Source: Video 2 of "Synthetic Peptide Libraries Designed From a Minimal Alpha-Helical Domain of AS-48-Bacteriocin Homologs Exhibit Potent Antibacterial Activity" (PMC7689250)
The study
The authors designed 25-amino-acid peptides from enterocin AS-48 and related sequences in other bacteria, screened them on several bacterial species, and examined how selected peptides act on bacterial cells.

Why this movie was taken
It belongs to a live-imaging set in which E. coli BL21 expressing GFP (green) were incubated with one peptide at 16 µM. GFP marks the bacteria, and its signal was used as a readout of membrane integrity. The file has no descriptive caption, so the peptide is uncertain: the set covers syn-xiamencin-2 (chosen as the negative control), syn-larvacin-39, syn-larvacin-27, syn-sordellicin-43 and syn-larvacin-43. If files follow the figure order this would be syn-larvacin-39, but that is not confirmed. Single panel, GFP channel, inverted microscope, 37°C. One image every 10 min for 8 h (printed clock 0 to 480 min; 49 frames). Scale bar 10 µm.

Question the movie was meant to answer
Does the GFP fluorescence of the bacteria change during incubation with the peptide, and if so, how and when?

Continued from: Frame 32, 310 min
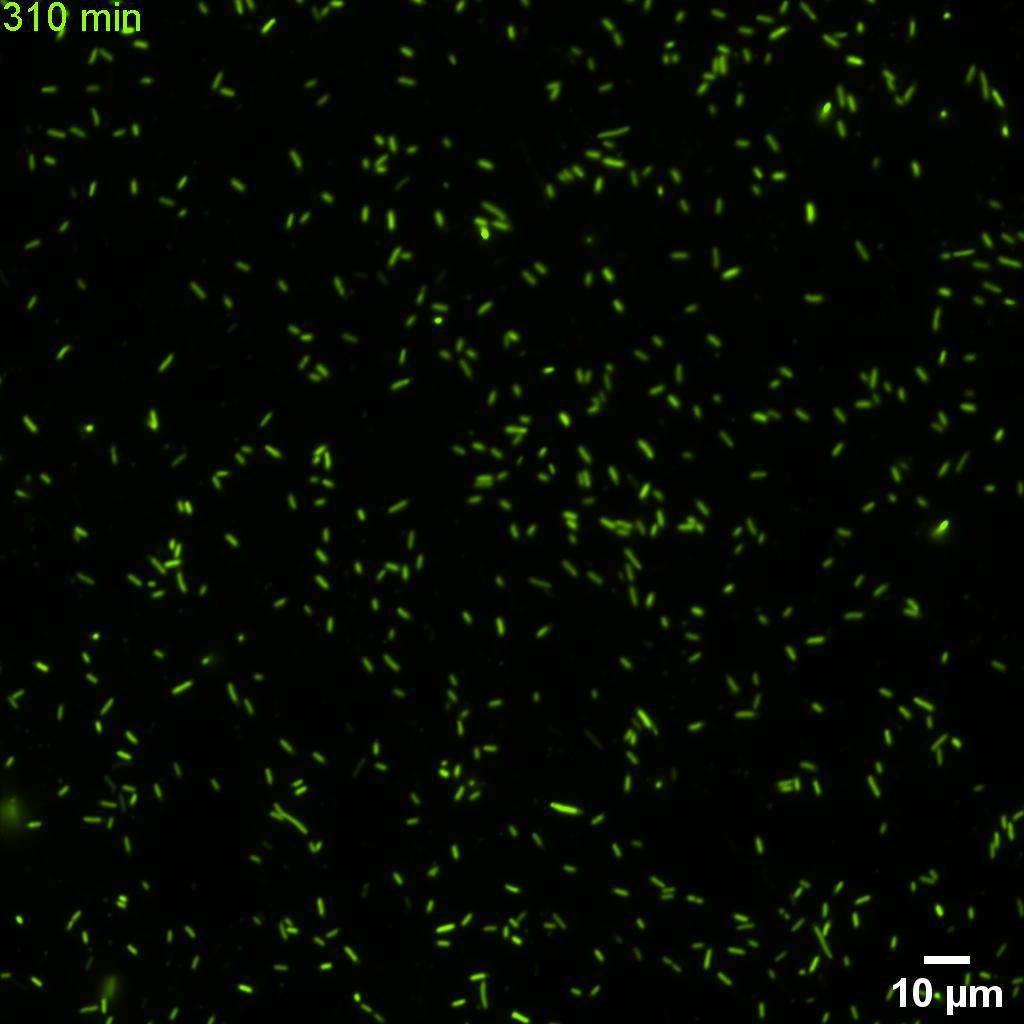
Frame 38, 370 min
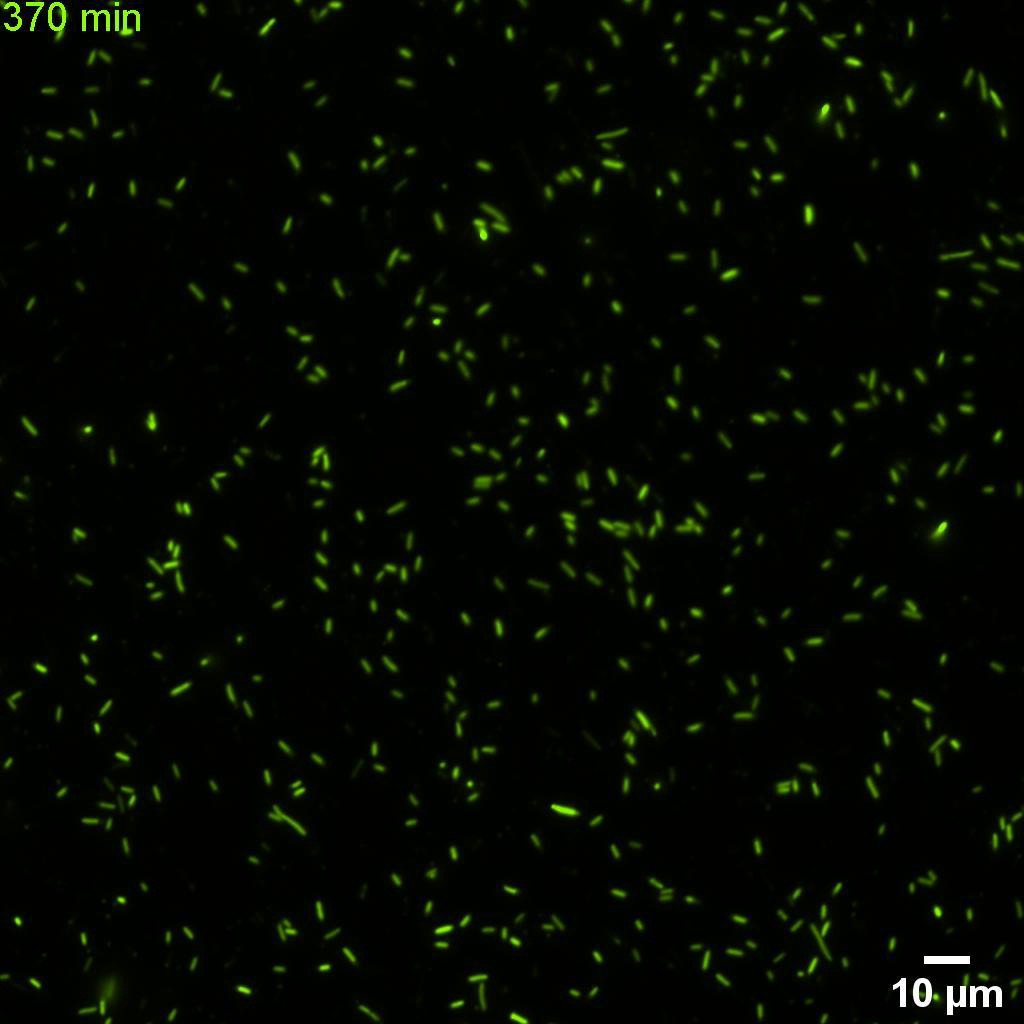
The E. coli are now losing cells noticeably in the upper central region: about a quarter of its remaining rods fail between 310 and 370 min, against about one in seven elsewhere. At least some lose their GFP without leaving the surface. One rod toward the left of this region holds its signal to 320 min, then drops to about a quarter of it at the same spot by 330 min; another, to the right, becomes a fainter remnant over the same 10 min. These fit sudden protein-sized leakage from envelopes that are not fully dispersed.

Other cells look gone: a short bright rod by 330 min, one of a close pair by 360 min and an upright rod higher up by 370 min. Each still leaves a trace of its former signal in place, below a tenth, so they too probably emptied or lysed on the surface, though a cell that tore away and left fragments could look alike.

The local excess may reflect accumulating damage, starvation or chance, and losses remain staggered, with adjacent cells keeping GFP. The surviving rods are still about as bright as at the start and the bright lower filament persists. Their GFP-filled part is about 5% shorter than at 0 min, with no division, so there is slow contraction but no growth and no shared collapse.

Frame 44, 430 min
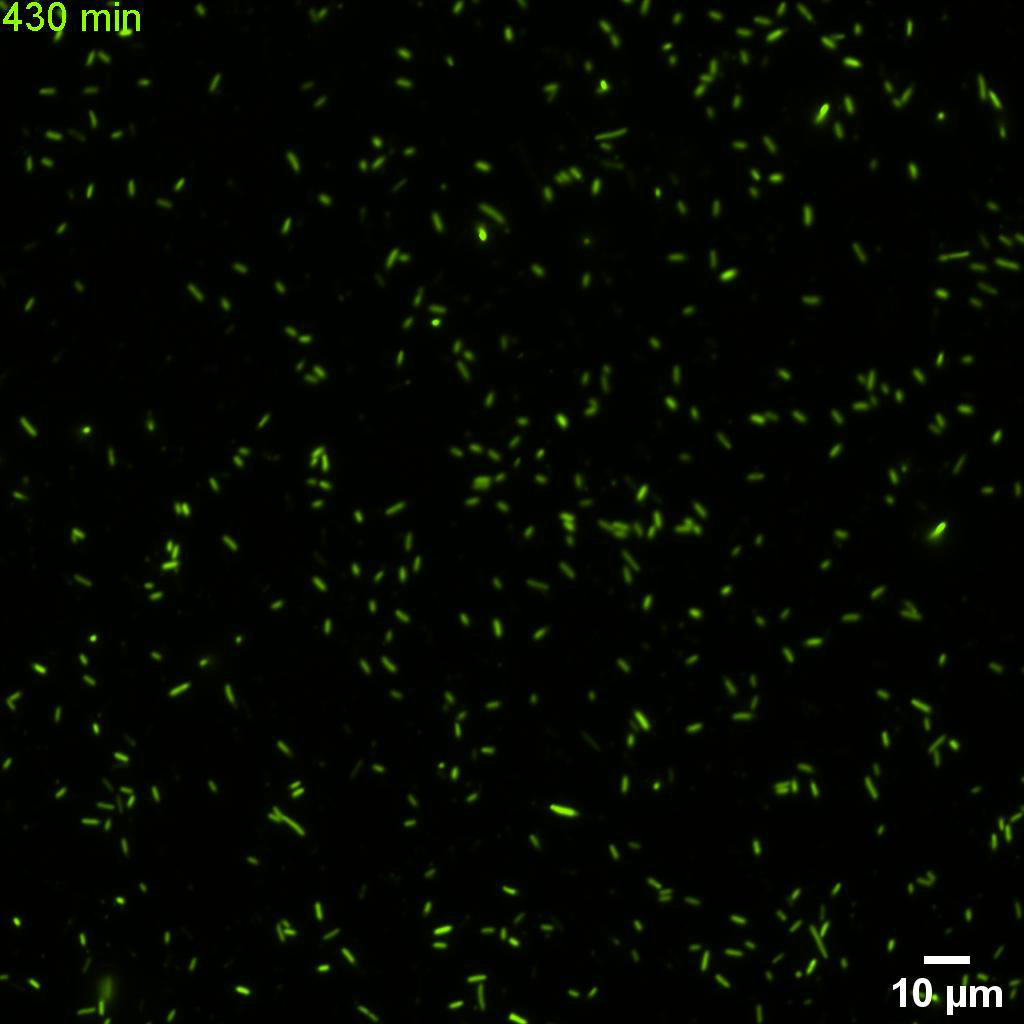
The E. coli population continues to fail cell by cell, and past seven hours most remaining rods still hold GFP to both poles at about their starting brightness, so their membranes have no large breach. The clearest in-place loss is a bright rod in the upper centre that drops to a faint rod of the same length between 370 and 380 min and stays faint, at about a quarter of its signal, while rods beside it keep theirs. That abrupt, local drop fits leakage of soluble GFP from an envelope that keeps its shape better than bleaching does.

Other cells leave much less: one rod of the upper central cluster goes between 400 and 410 min while its parallel neighbour stays, and another rod below follows by 420 min. Very faint traces at most such sites favour lysis in place, without excluding detachment that leaves fragments.

One lying rod near the top gains a compact, very bright partner at 430 min. The original rod is still visible beneath at its own angle, and the combined signal nearly doubles, so a second cell has probably settled on it. Some GFP-filled cells therefore remain in suspension after seven hours.

The bright lower filament persists, and growth and division remain undetectable.

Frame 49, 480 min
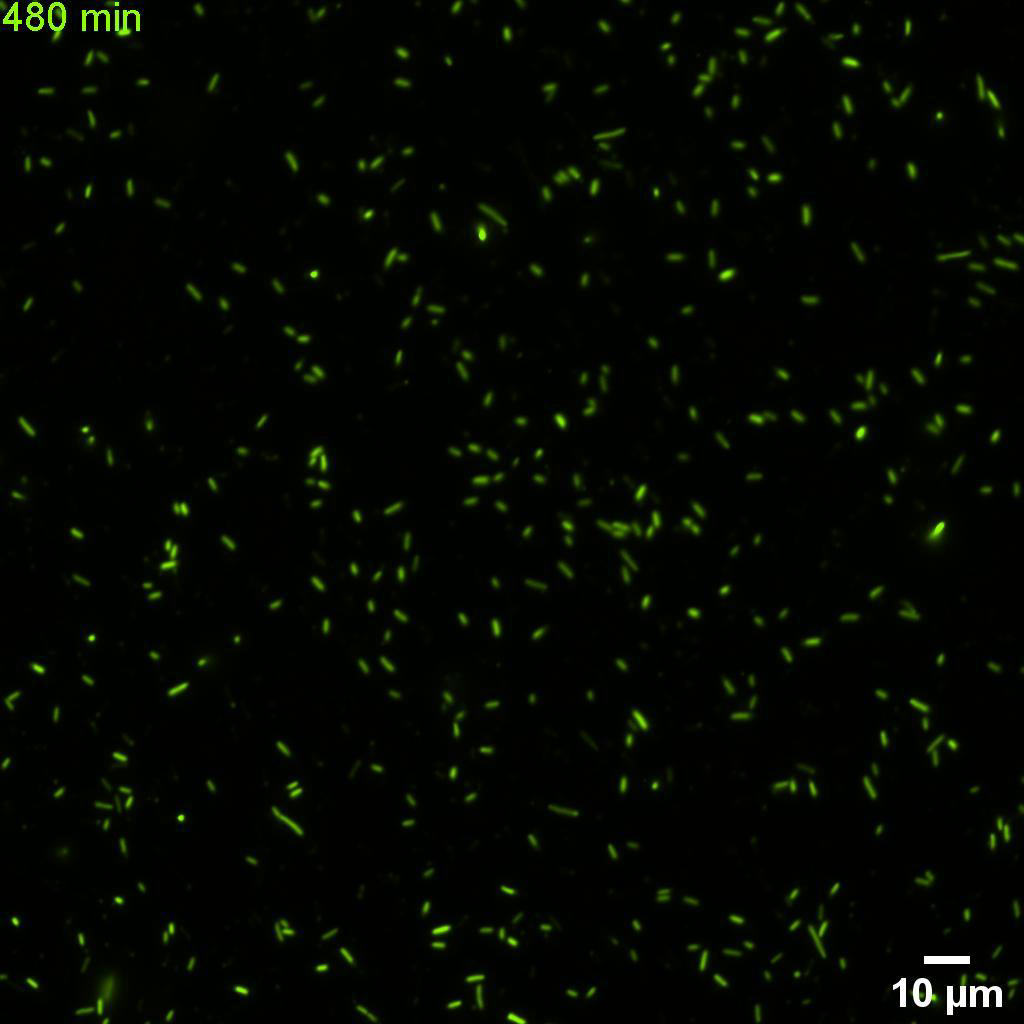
The persistent bright filament in the lower half finally loses much of its GFP, as single-cell failure continues to the end. It stays bright to 460 min, then by 470 min holds about 30% of that signal and remains so. Its GFP-filled body had shortened from about 7 to under 6 µm since the start; after the drop the residual GFP again spans about 7 µm, and one tip becomes brighter than before. The cytoplasm had probably pulled back from that pole, and GFP spread through the whole envelope once the inner membrane broke. Loss of an overlapping cell would not brighten the tip. The lasting residue suggests a partial leak that closed, or GFP held by the remaining envelope. A bright rod at upper right vanishes between 450 and 460 min without an outline, so it may have detached or lysed.

The bright cell that had joined the rod near the top leaves by 480 min, and the rod keeps its usual GFP. A few compact bright cells appear by 470–480 min; some have probably resettled.

Over eight hours the number of bright cells falls by about 55%, yet survivors end about as bright as they began. They are some 7% shorter and look wider, show no clear division, and have not grown. The widening may be focus, but blur would lengthen them, so the shortening is probably real. The movie shows staggered losses without population-wide leakage. Retained GFP does not prove viability, and without a control the failures cannot be assigned to the peptide.

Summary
E. coli keeps soluble GFP only while its inner membrane and wall have no protein-sized breach. At 0 min hundreds of rods were filled with GFP, and through 20 min almost all kept it while bright cells, probably from suspension, settled among them. Rods brightened by about a fifth to 40–50 min, from GFP synthesis, maturation or focus, then slowly returned to about their starting level. From about 40 min, single cells failed abruptly, mostly within one 10-min step and beside steady neighbours. Some became clear faint rods in place (50, 80, 310, 330, 380 min). Most others, though they look gone, left a trace of a few per cent of their signal where they lay: 86% of 261 well-isolated losses exceeded what empty sites show. Emptying or lysis on the surface therefore looks commoner than clean detachment, though fragments left by detaching cells could mimic it. Bright cells fell from about 570 to 450 at 190 min, 310 at 370 min and 257 at 480 min, a loss of about 55%. Settling was mainly over by about 90 min. Survivors held GFP to both poles and shortened by about 7%, with no clear growth or division. The peptide, expected to disturb bilayers, caused no synchronized release of GFP here, though ion-sized lesions would be invisible.

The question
Fluorescence changes mainly through the staggered loss of individual cells, with no net dimming of survivors relative to 0 min. Losses are few before 40 min, then run at about 9–16% of the remaining cells per hour to the end. Single-cell drops at 70–80, 300–310, 320–330 and 370–380 min are the clearest leakage in place. The movie answers partly: it shows how and when the signal changes, but GFP alone does not tell what broke each cell. Three companion movies also lose bright cells, to about 2%, 25% and 30% of their starting number against about 45% here, but they differ in exposure and focus, and none is identified as a control. The losses cannot be assigned to peptide action, and retained GFP does not prove viability.

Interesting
First, cells in the same surroundings fail hours apart, and nearest neighbours fail no closer in time than chance. This points to differences between cells, such as envelope state or bound peptide. I am confident of the staggered timing, not its cause. Labelled peptide, propidium iodide and a voltage dye, tracked per cell beside untreated cells, would separate these.

Second, some cells empty in stages. The top filament dims in two steps (40–50 and 60–70 min), and the central filament (130 min) and a left-edge cell (160 min) keep GFP at one end while the rest is a faint outline. Sealed septa or cytoplasm drawn back to one pole could explain this; confidence is moderate. Membrane and wall dyes would tell them apart. High GFP and length do not explain failure: among 443 tracked cells the brightest fifth were lost no more often than average, and the longest fifth about as often as others.

Third, survivors keep GFP but do not grow, and their GFP-filled part shortens, most in the longest cells. The lower filament's residual GFP regains the original length when it fails at 470 min, as if the cytoplasm had shrunk within the envelope. The peptide LL-37 also halts E. coli growth and gradually shortens cells [PMC6338858], but starvation stops growth within minutes too [PMC13639054]. They could be starved, dormant, depolarized or dead with a sealed envelope. Washing out the peptide, adding rich medium and watching for regrowth, with a peptide-free control, would distinguish these states.

